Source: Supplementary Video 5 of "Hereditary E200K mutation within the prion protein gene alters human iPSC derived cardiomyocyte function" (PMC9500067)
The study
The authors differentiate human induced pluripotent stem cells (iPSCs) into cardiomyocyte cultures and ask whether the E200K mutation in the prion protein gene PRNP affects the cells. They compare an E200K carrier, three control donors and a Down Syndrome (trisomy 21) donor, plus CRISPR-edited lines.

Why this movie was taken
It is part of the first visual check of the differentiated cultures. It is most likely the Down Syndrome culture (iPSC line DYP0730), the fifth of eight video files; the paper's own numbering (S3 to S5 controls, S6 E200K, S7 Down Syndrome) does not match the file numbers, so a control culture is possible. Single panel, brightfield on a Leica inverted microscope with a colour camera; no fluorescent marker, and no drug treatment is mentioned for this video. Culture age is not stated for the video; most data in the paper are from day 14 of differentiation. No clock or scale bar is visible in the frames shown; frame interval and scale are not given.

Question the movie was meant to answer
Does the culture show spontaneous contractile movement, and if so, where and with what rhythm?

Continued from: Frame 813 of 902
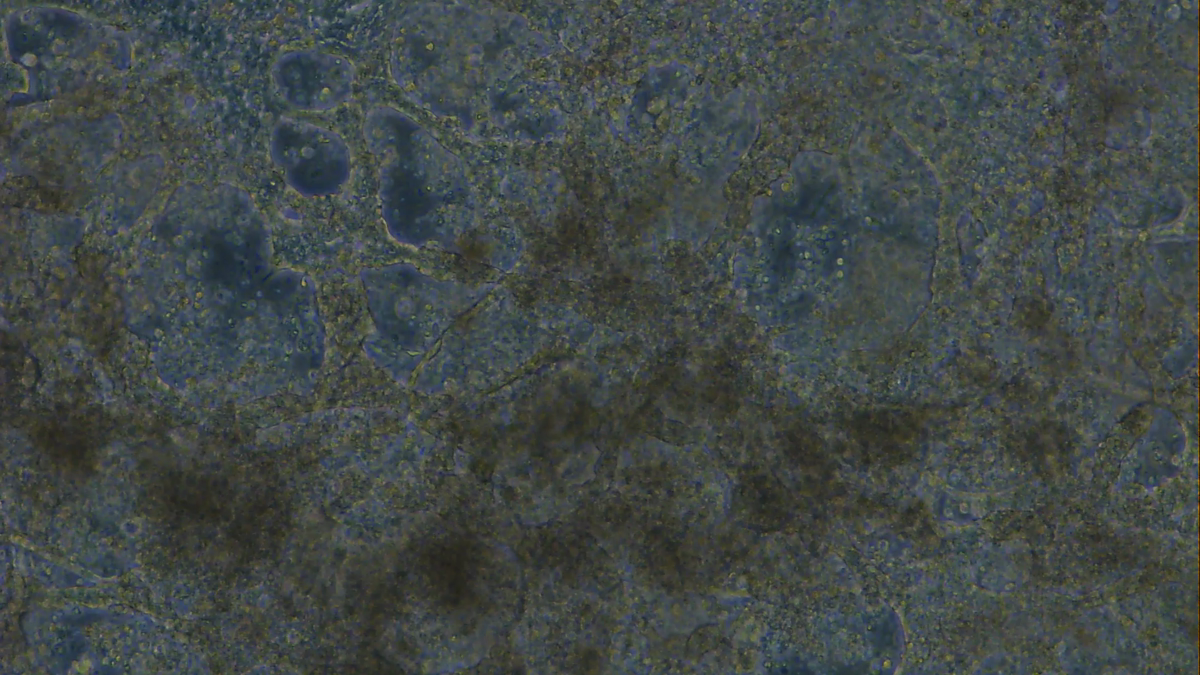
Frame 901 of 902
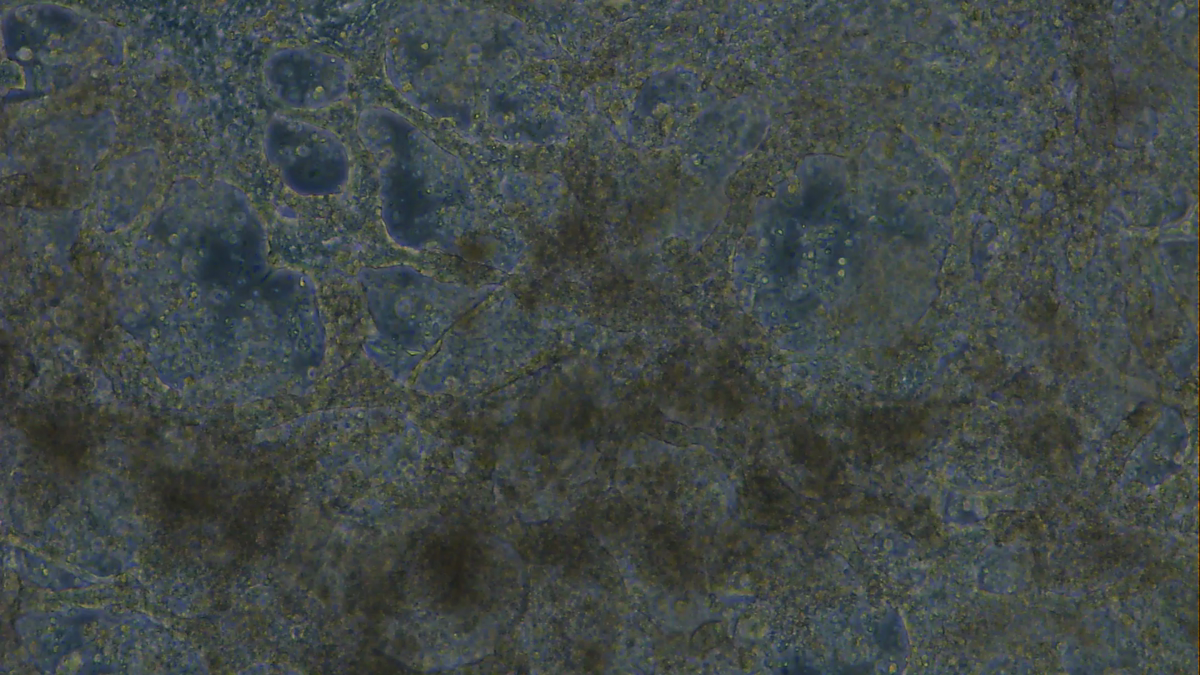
The culture keeps its new contraction order to the end. The upper-left tissue shortens fastest at about frame 843, and the front again crosses the top and reaches the right-hand mass near frame 881, almost 40 frames later. The branched cord is most inward at about frames 828 and 881 and most outward near 853, so the interval holds the end of one beat on the right and all of the next. That last cycle is 53 frames, close to the original pace, and the right-hand mass again loses about 9% of its area.

Rate and stroke have therefore largely recovered while the route has not. This fits a new dominant pacemaker near the upper left that now drives the sheet steadily, although a stable reentrant path cannot be excluded.

At frame 901 the right flank has recoiled outward and the upper-left windows lie near their outward turning point, where their next contraction would start. The windows, cords and clumps keep their plan. Beats per minute and any genotype effect cannot be read from this movie.

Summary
This iPSC-derived culture beats spontaneously throughout, probably because self-pacing cardiomyocytes release calcium, shorten in sequence through gap junctions and tow the surrounding stroma. Sixteen contractions pass the right flank, and both flanks take part in every cycle, drawn toward the middle and then recoiling. The cell mass near the right margin loses 7 to 10% of its area per beat, shortening in about 7 frames and mostly re-extending over 20 or more; the upper-left tissue loses 5 to 7%.

For the first 12 contractions, shortening starts almost together in the lower right tissue and around the upper-left windows, spreads up both flanks and ends along the top edge. The cycle is 53 frames until about frame 475, then 57 to 59. After about frame 650 the order changes: each contraction begins in the upper left, sweeps across the top and reaches the right-hand mass 30 to 40 frames later, where the lag had been 8 to 14. The right flank waits 65 frames for its first beat by this route, and its cycle then shortens to 53 again. Windows, cords and clumps keep their plan, so no contracture or detachment is visible.

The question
Yes, the culture contracts spontaneously. Movement is strongest on the right, between the large window and the margin, strong around the upper-left windows, and weakest in the dense central band. Local shortening, not only displacement, occurs on both flanks, so both probably contain cardiomyocytes, though no marker confirms it. The rhythm is very regular at first, slows by about 8%, and recovers after the contraction order changes; no beat is missed. Without a frame interval, beats per minute cannot be given. One culture of unconfirmed identity shows no genotype effect.

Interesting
First, the contraction order switches near frame 650. A pacemaker nearer the upper left may have taken over when the route from below failed; pacemaker translocation is known in stem-cell cardiomyocyte cultures [PMC8920264]. I am confident of the switch, because the upper left fired after 50 frames while the right waited about 65, which dropped frames cannot produce. I am unsure of its cause. Voltage or calcium mapping would locate the source.

Second, shortening takes about 20 frames to cross the field early and nearly 40 later, a large part of the cycle. Slow conduction through stroma-rich cords could cause this, and so could a reentrant wave that partly lies outside the field; spontaneous reentry is known in rat cardiomyocyte monolayers [PMC4452796]. A wider field, or gap-junction block, would separate the two.

Third, the beat slows, the right-hand stroke weakens and its delay grows for a few beats before the switch. This could be failing conduction or a slowing pacemaker, perhaps from cooling; my confidence in either is low. Time-stamped recording at controlled temperature would test it.

